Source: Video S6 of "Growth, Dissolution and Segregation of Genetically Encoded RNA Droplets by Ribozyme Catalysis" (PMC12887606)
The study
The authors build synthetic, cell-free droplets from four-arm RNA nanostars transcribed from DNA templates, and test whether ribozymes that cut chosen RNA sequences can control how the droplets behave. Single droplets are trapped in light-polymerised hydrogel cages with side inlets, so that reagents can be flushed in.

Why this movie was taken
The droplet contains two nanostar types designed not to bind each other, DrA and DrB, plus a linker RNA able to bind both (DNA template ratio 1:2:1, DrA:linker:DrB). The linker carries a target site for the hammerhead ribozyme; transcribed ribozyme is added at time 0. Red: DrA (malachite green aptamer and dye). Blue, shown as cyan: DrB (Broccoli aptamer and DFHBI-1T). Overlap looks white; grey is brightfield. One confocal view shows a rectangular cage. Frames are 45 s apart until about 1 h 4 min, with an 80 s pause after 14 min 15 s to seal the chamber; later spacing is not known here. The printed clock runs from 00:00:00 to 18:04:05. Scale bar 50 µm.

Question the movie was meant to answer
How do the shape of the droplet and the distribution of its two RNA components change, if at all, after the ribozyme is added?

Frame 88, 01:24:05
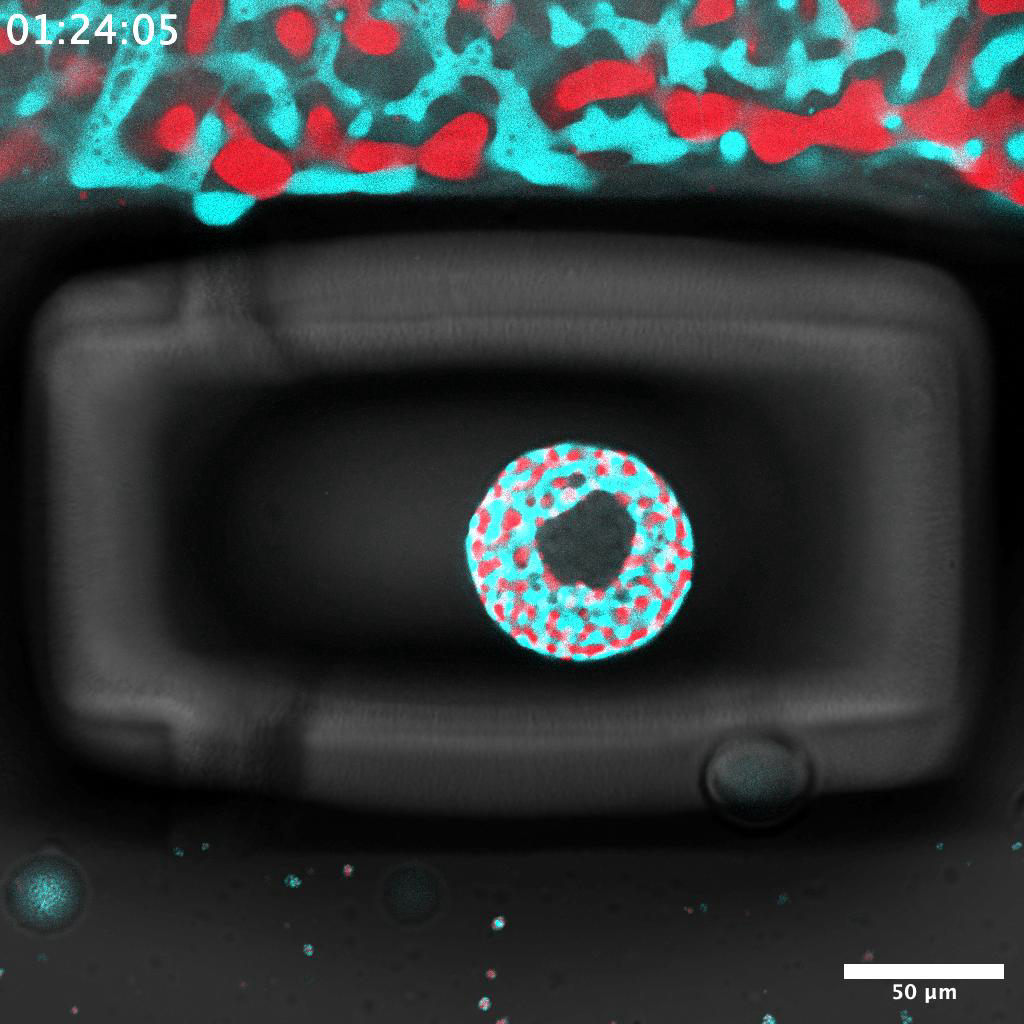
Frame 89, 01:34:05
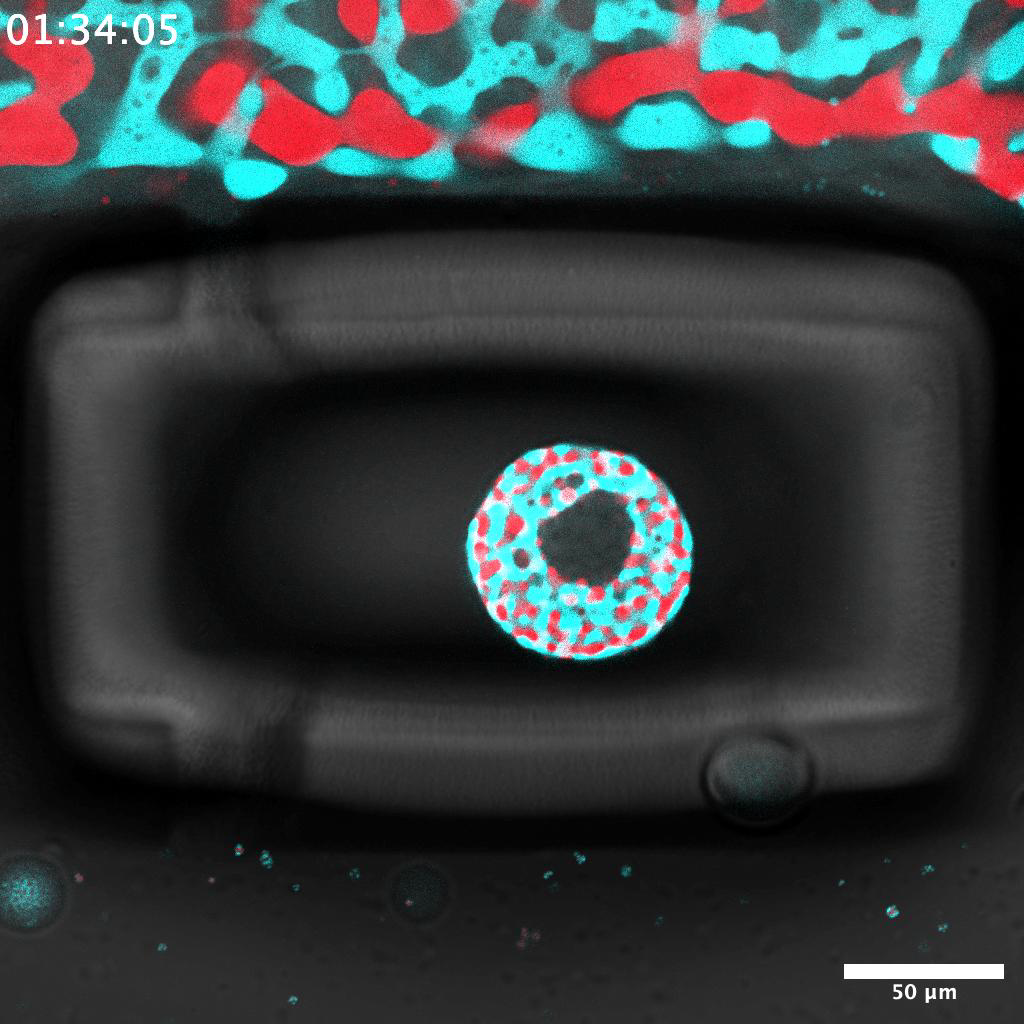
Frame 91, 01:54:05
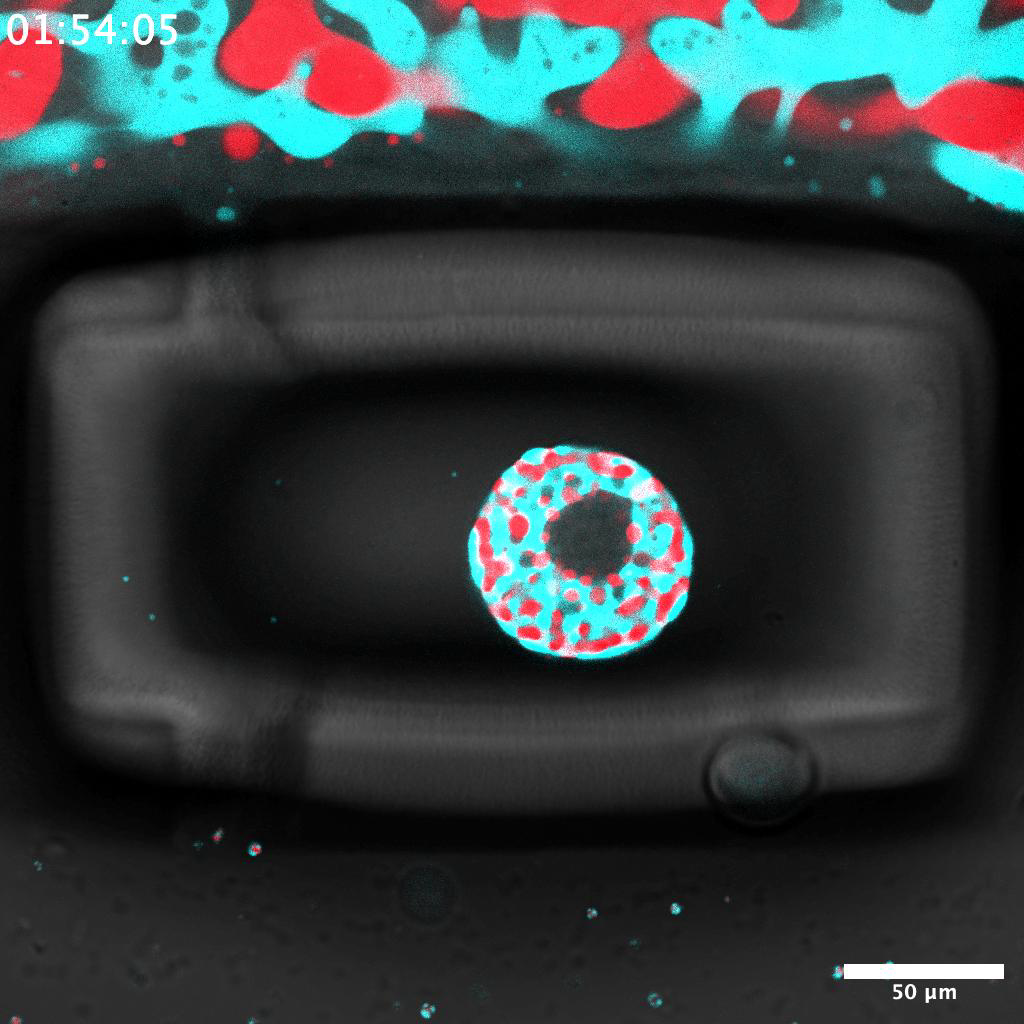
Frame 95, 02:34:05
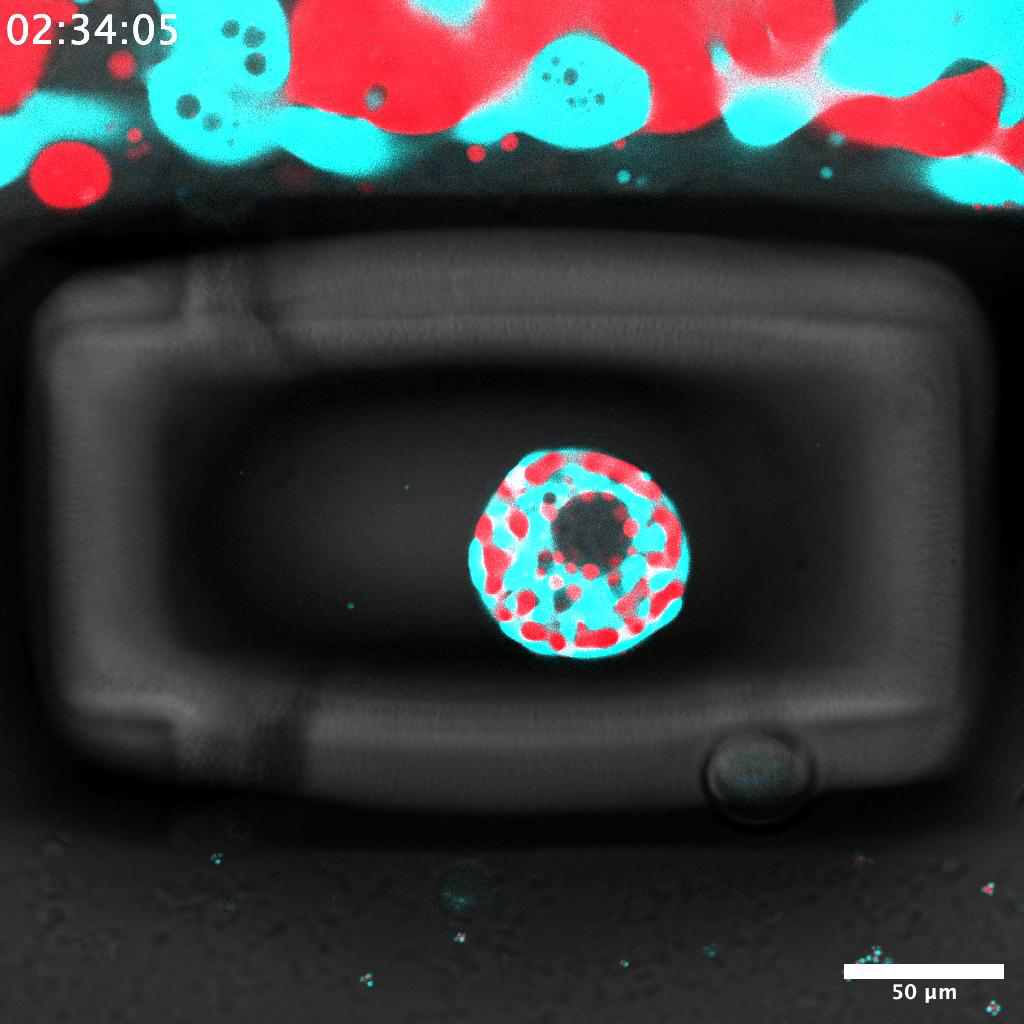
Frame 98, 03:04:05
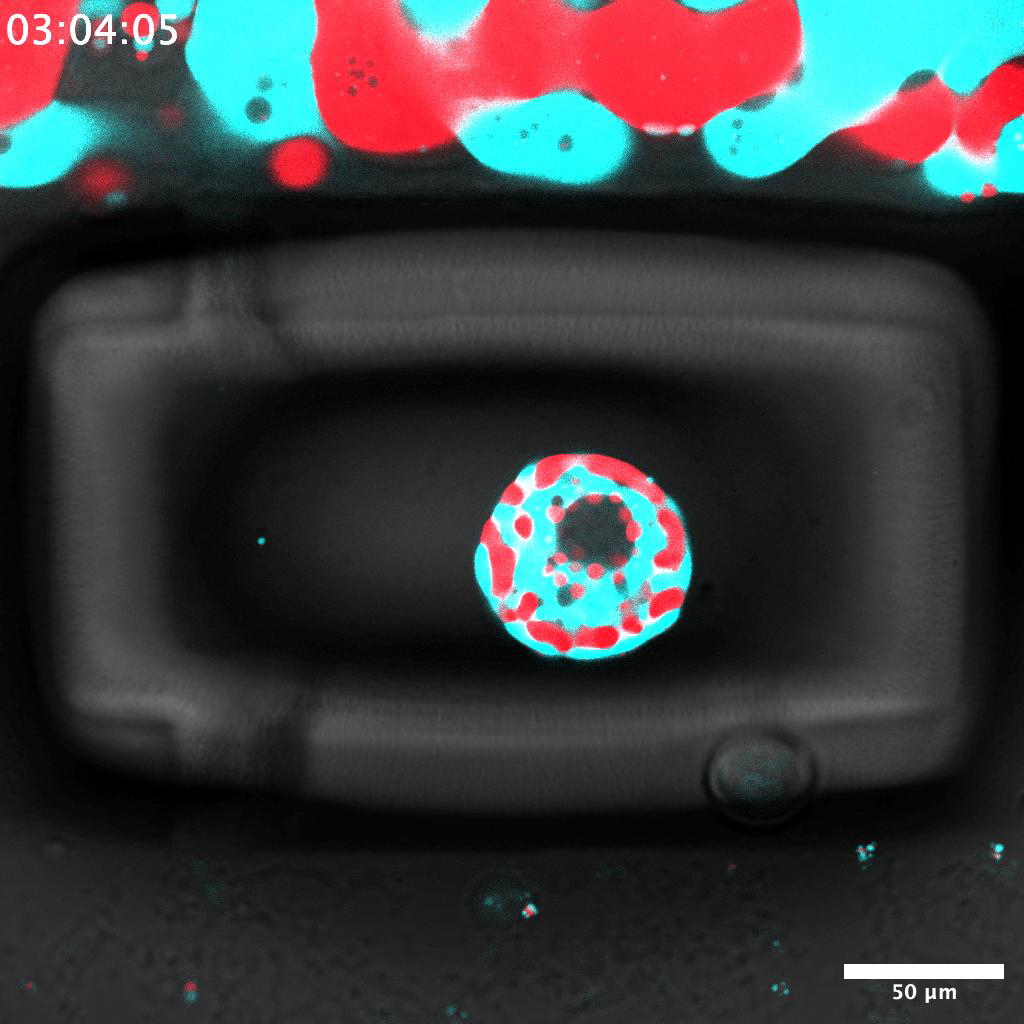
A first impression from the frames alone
Round solvent voids sit in DrB but hardly ever in DrA. From about 1 h 24 min to 4 h 34 min, round dim voids are repeatedly seen inside DrB struts and lobes, while equally large DrA masses look free of them. DrA instead carries small inclusions or edge beads with Broccoli signal. In the trapped droplet the small dim gaps also mostly border or lie in DrB. Two nanostars of similar architecture would be expected to behave alike. Inference: DrB may be more viscous or elastic and so trap solvent as its connected network coalesces, or one linker fragment may stay in DrB and draw in water. Earlier network topology, with DrB continuous and DrA as separate spots, could be enough on its own.

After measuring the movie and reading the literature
Water pockets collect in one RNA liquid
In one large body of two RNA liquids separating after a ribozyme was added, 104 of 110 counted sightings of small enclosed water pockets were in one liquid and 6 in the other; the cause is untested.

What cannot be claimed comes first: this is one large body in one movie, no other movie contains DrB, and no test of cause could be run.

Within that body the observation holds. As the two RNAs demix, small round water pockets lie almost only in DrB. At the main threshold 104 of 110 enclosed sightings over frames 87-113 were in DrB and 6 in DrA, for similar areas; the other thresholds gave 40 of 40 and 162 of 176. Nineteen of 21 frames up to 04:34 favour DrB, none DrA, two tie. Pockets recur between frames, so these are sightings rather than independent events. Clipping is alike in both phases, artificial deep holes were recovered equally well, and deep interior areas are comparable.

Several measurements pull the other way. DrA is not empty: about five or six pockets cross it at frame 98, and the detector caught only three. In the trapped droplet no pocket was wholly in DrA, but only 47 of 208 sightings were wholly in DrB; the rest lay on the boundary, with DrB's share of the rings only modestly above its area share. Its central cavity, first walled by DrB, became mostly walled by DrA. Videos 3 and 4 show that cut DrA-type RNA vacuolates readily.

The cause is inferred. DrB begins as larger connected pieces, DrA as smaller ones, and the parent B design relaxes about 20% more slowly and melts higher. A connected, slower matrix could trap water as it coarsens; I give this 40%. It is incomplete: by frames 89 and 95 DrA's largest piece held the greater share of its phase, yet pockets stayed in DrB, and many early pockets are about 2 um holes inside struts. Retained linker halves are the main rival: nanostars with fewer loops cause vacuoles in a related system, and fragments inflate vacuoles in DNA droplets. But each half has two loops of one kind by design, so an asymmetry must be assumed.

The source paper reports central vacuoles, and nothing I read or viewed in it (Figure 4, S15-S17) assigns small pockets to one RNA. The nearest opened paper found bubbling most prominent in A. Vacuoles in nucleic-acid droplets are well known; what remains new is their one-sided placement in a single body. Unsaturated replicate stacks, labelled linker halves and swapped aptamers would decide.

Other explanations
(1) Unequal retention or action of cut linker halves, about 22%. For: nanostars with 1-3 kissing loops cause vacuoles in a related system; fragments inflate vacuoles in cut DNA droplets. Against: each half carries two loops of one kind by design, so an asymmetry must be added; fragments never imaged; cut DrA vacuolates too.
(2) Wetting, solvent preferring DrB, about 15%. For: the caged droplet's rim is poor in DrA (0.07-0.29 against area share 0.27-0.53, frames 88-188). Against: the central cavity's wall goes from 0.02 DrA at frame 56 to 0.64 at frame 105; in the large body DrA's solvent-facing share is near its area share (0.28 vs 0.30 at frame 86; 0.42 vs 0.51 at 105).
(3) Faulty DrB template or transcripts, about 8%. For: low-level mutation of a Broccoli nanostar template gives vacuoles. Against: high-fidelity PCR; untested.
(4) Nuclease or light damage, about 5%. Against: bubbling was most prominent in A in the parent work.
(5) Display or focus artefact alone, about 2%. Against: checks.
Remaining 8%: causes not listed, including a peculiarity of this single body.

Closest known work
NEAREST: PMC11567899 (opened, passages only). Same: parent A (MGA) and B (Broccoli) nanostars, chimeric linker, bubbles, cavities at the interphase contact, hollow shapes. Differs: bubbling most prominent in A and ascribed to nucleases or photodamage; linker not cleaved in passages read.
PMC13680278 (opened, passages only): nanostars with fewer kissing loops produce long-lived vacuoles in RNA droplets, including Broccoli designs. Differs: not two immiscible phases after linker cleavage, in passages read.
PMC10275875 (opened, passages only): restriction-cut DNA nanostar droplets grow vacuoles. Differs: one liquid, and the nanostars themselves are cut.
PMC11289419: not opened.
LEFT AS NEW: only the one-sided placement of small voids, DrB over DrA, in one body after linker cleavage.

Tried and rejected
- Saturation hiding DrA voids: not supported (60%-deep holes only).
- Too little DrA interior: not supported.
- Simple rule that solvent always sits in DrB: contradicted by the central cavity wall.
- DrA unable to hold voids: contradicted by frame 98 and Videos 3-4.
- Trapped droplet as a clean replicate: rejected, 161 of 208 sightings at the boundary.
- Steadily greater DrB connectivity: contradicted at frames 89 and 95.
- Checks gave no output and were replaced by a check.

